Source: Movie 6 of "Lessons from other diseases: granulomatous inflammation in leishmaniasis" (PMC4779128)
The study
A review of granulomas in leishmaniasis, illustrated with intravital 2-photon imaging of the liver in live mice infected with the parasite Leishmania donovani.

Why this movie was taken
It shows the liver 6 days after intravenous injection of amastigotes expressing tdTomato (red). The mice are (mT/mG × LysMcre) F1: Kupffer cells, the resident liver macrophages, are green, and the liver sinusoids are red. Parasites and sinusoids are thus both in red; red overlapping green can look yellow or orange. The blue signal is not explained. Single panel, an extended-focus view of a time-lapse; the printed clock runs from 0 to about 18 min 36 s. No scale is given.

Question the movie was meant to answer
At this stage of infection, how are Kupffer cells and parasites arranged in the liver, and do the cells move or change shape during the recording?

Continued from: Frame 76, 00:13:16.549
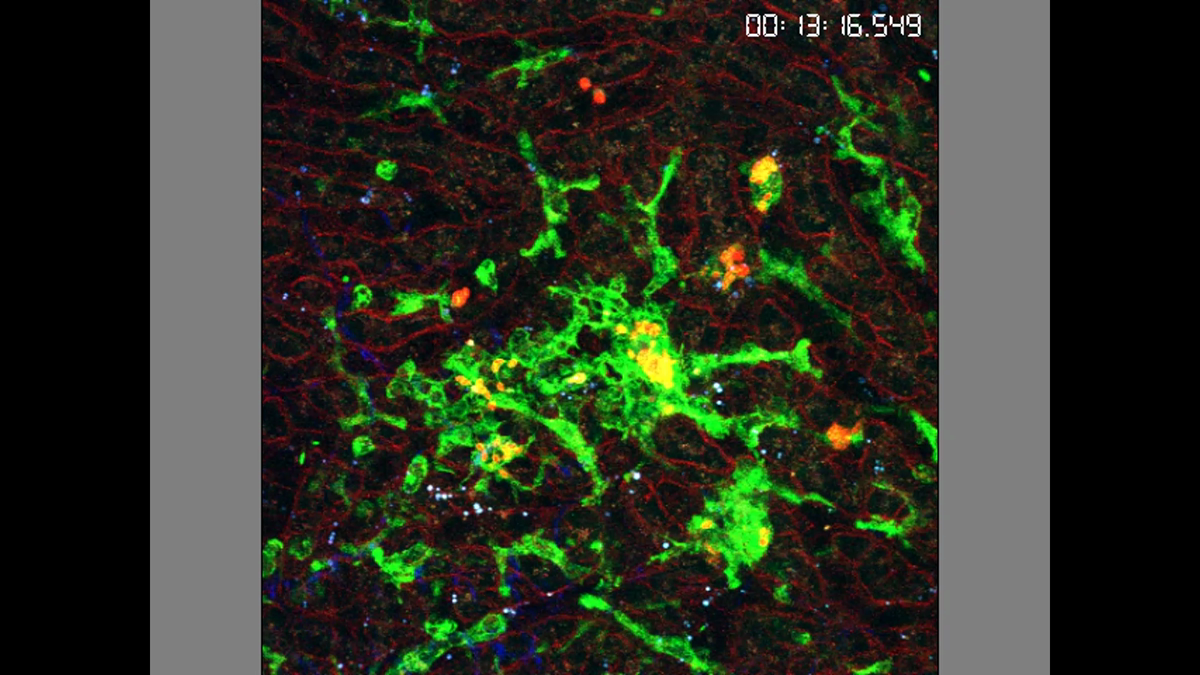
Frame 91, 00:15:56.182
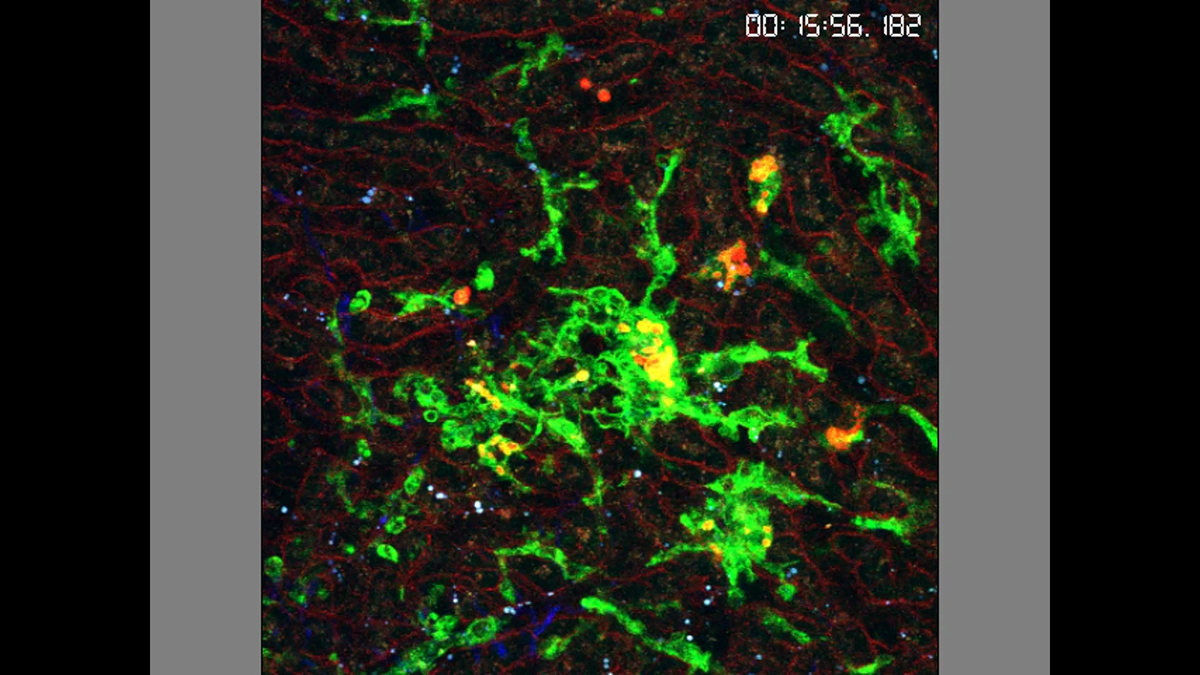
The granuloma core stays anchored while individual Kupffer cells reach and reshape around it. The elongated cell just above the central aggregate has a narrow stalk clearly touching the aggregate at 15:56. Its tail has come up to this edge before, notably around 4:24 and 12:49, so this looks like repeated contact by a mobile process, probably actin-driven, rather than a first approach. The linking cell between the aggregates stays against the central one, while its tip toward the smaller aggregate comes and goes.

In the aggregate's upper part, the honeycomb persists to 14:09, then flattens by 14:36 into an arch over the open central gap, so these membranes are deformable rather than fixed compartments.

An outlying parasite cluster shows a curved tail from 13:42 to 15:56. The same tail was visible at 5:44 and 6:10, so changing depth explains it better than new stretching or parasite growth. A patch of parasites with little GFP, glimpsed at several earlier times, likewise appears at 13:42 and 15:02 and fades between.

On the opposite flank, parasite signal drops at 15:29 and recovers at 15:56, and the oval cell and a small ringed cell tend to alternate. Both support depth shifts. The formerly hooked cell lengthens and recompacts beside its parasite clump, still without visible uptake.

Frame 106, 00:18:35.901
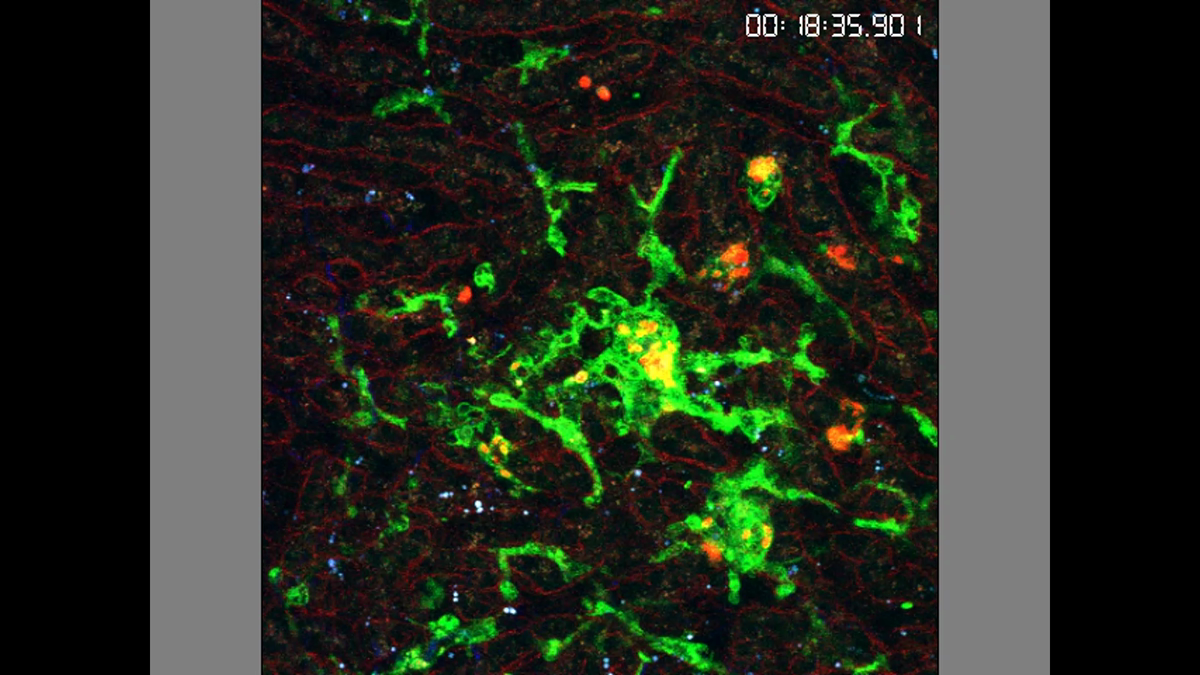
The granuloma ends the recording much as it began: the densest parasite cluster is still held in the central Kupffer cell aggregate, while finer processes and surrounding cells vary. This supports a lesion of sedentary infected macrophages with flexible edges. The linking cell, after its early exchange of partners, finishes against the central aggregate and separate from the smaller one.

On the opposite flank, bar-like parasite signal rises and falls between successive scans before being reduced to spots by 18:35. Such reversals fit depth shifts better than parasite killing. Beneath them runs a slower loss: nearby ringed cells and fibrous signal thin, which fits gradual drift in depth, and the sinusoidal tdTomato dims by about a third across the tissue, probably from bleaching. A long, curved Kupffer cell process there keeps its place throughout.

The outlying cluster's curved tail weakens around 16:49–17:16 and returns by 17:42, again more like changing depth than growth. The patch of parasites with little GFP is bright at 18:09 and 18:35, but it had come and gone before, so it is not a new infection focus.

The narrow stalk from the cell above the aggregate is visible again at the end, consistent with repeated contact, though not proof of adhesion. The formerly migrating cell is still parked by its parasite clump.

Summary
Kupffer cells live along liver sinusoids, capture particles from blood and host *L. donovani* amastigotes. In other work, Kupffer cells moving from nearby sinusoids form almost the whole infected granuloma core (PMC2837408). Here, at 0:00, the cells already form a large, parasite-rich aggregate and a smaller one, among branched cells that appear moulded to sinusoids. The densest parasite cluster stays in the central aggregate to 18:35. Because amastigotes cannot crawl, this fits sedentary host cells.

The lesion's edges are more flexible. The crescent-shaped cell between the aggregates touches the smaller one at 0:00, lets go by 1:46, regains contact by 9:43, touches both aggregates at 10:36 and again at 12:23–12:49, and ends against the central one. Round GFP-positive cells, possibly monocytes or neutrophils, appear, crawl or vanish, and one seems to join the edge by 4:24. A lobed cell migrates two to three of its diameters from about 5:17, then stops beside a parasite clump by 9:17. The central aggregate's upper membranes form a honeycomb, clearest at 12:49, then flatten into an arch by 14:36.

Much of the opposite flank's waxing and waning (11:29–11:56, 15:29–18:35) is reversible and probably reflects depth shifts, over a slower drift and tdTomato bleaching. No parasite uptake, killing or division is demonstrated.

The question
Partly answered. Arrangement is fairly clear: Kupffer cells cluster around most visible parasites in two unequal aggregates, while others remain spread along sinusoids; several parasite clumps lie outside with little GFP (0:00, 6:10, 18:35). Projection prevents proof that parasites are intracellular.

Movement is clear in outline: the core and most elongated cells stay put, processes touch and release (1:46, 10:36, 12:49, 15:56), and small round or lobed cells travel (3:58, 6:10, 8:24). Depth shifts obscure how much flank remodelling is real, and the round cells' identity is unknown. Without a scale, absolute speeds cannot be given. Nineteen minutes cannot show how the granuloma assembled.

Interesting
1. Several parasite clumps have little GFP around them whenever they are in view. Their hosts may be unrecombined Kupffer cells, LysM-negative cells, or cells with weak GFP. I am confident of the weak overlap, not its cause. Test with single-plane 3D stacks and staining for CLEC4F, F4/80 and endothelial markers.

2. Round GFP-negative spaces form a changing honeycomb in the central aggregate (about 11:03–14:36), and a larger gap is present from start to end. They could hold lymphocytes, trapped hepatocytes or vessel lumen. Their presence is moderately certain, their contents unknown. Test with labelled T cells, a hepatocyte marker and a blood tracer.

3. The lobed GFP-positive cell leaves its place at about 5:17, travels for some four to five minutes, then bends and compacts beside a parasite clump for the remaining nine minutes without visible uptake. Migration and arrest are fairly certain; that the parasites or their host caused the stop is speculative, since it may simply be confined there. Test with Ly6G and CCR2 reporters, thicker stacks, and comparison with cells beside parasite-free tissue.

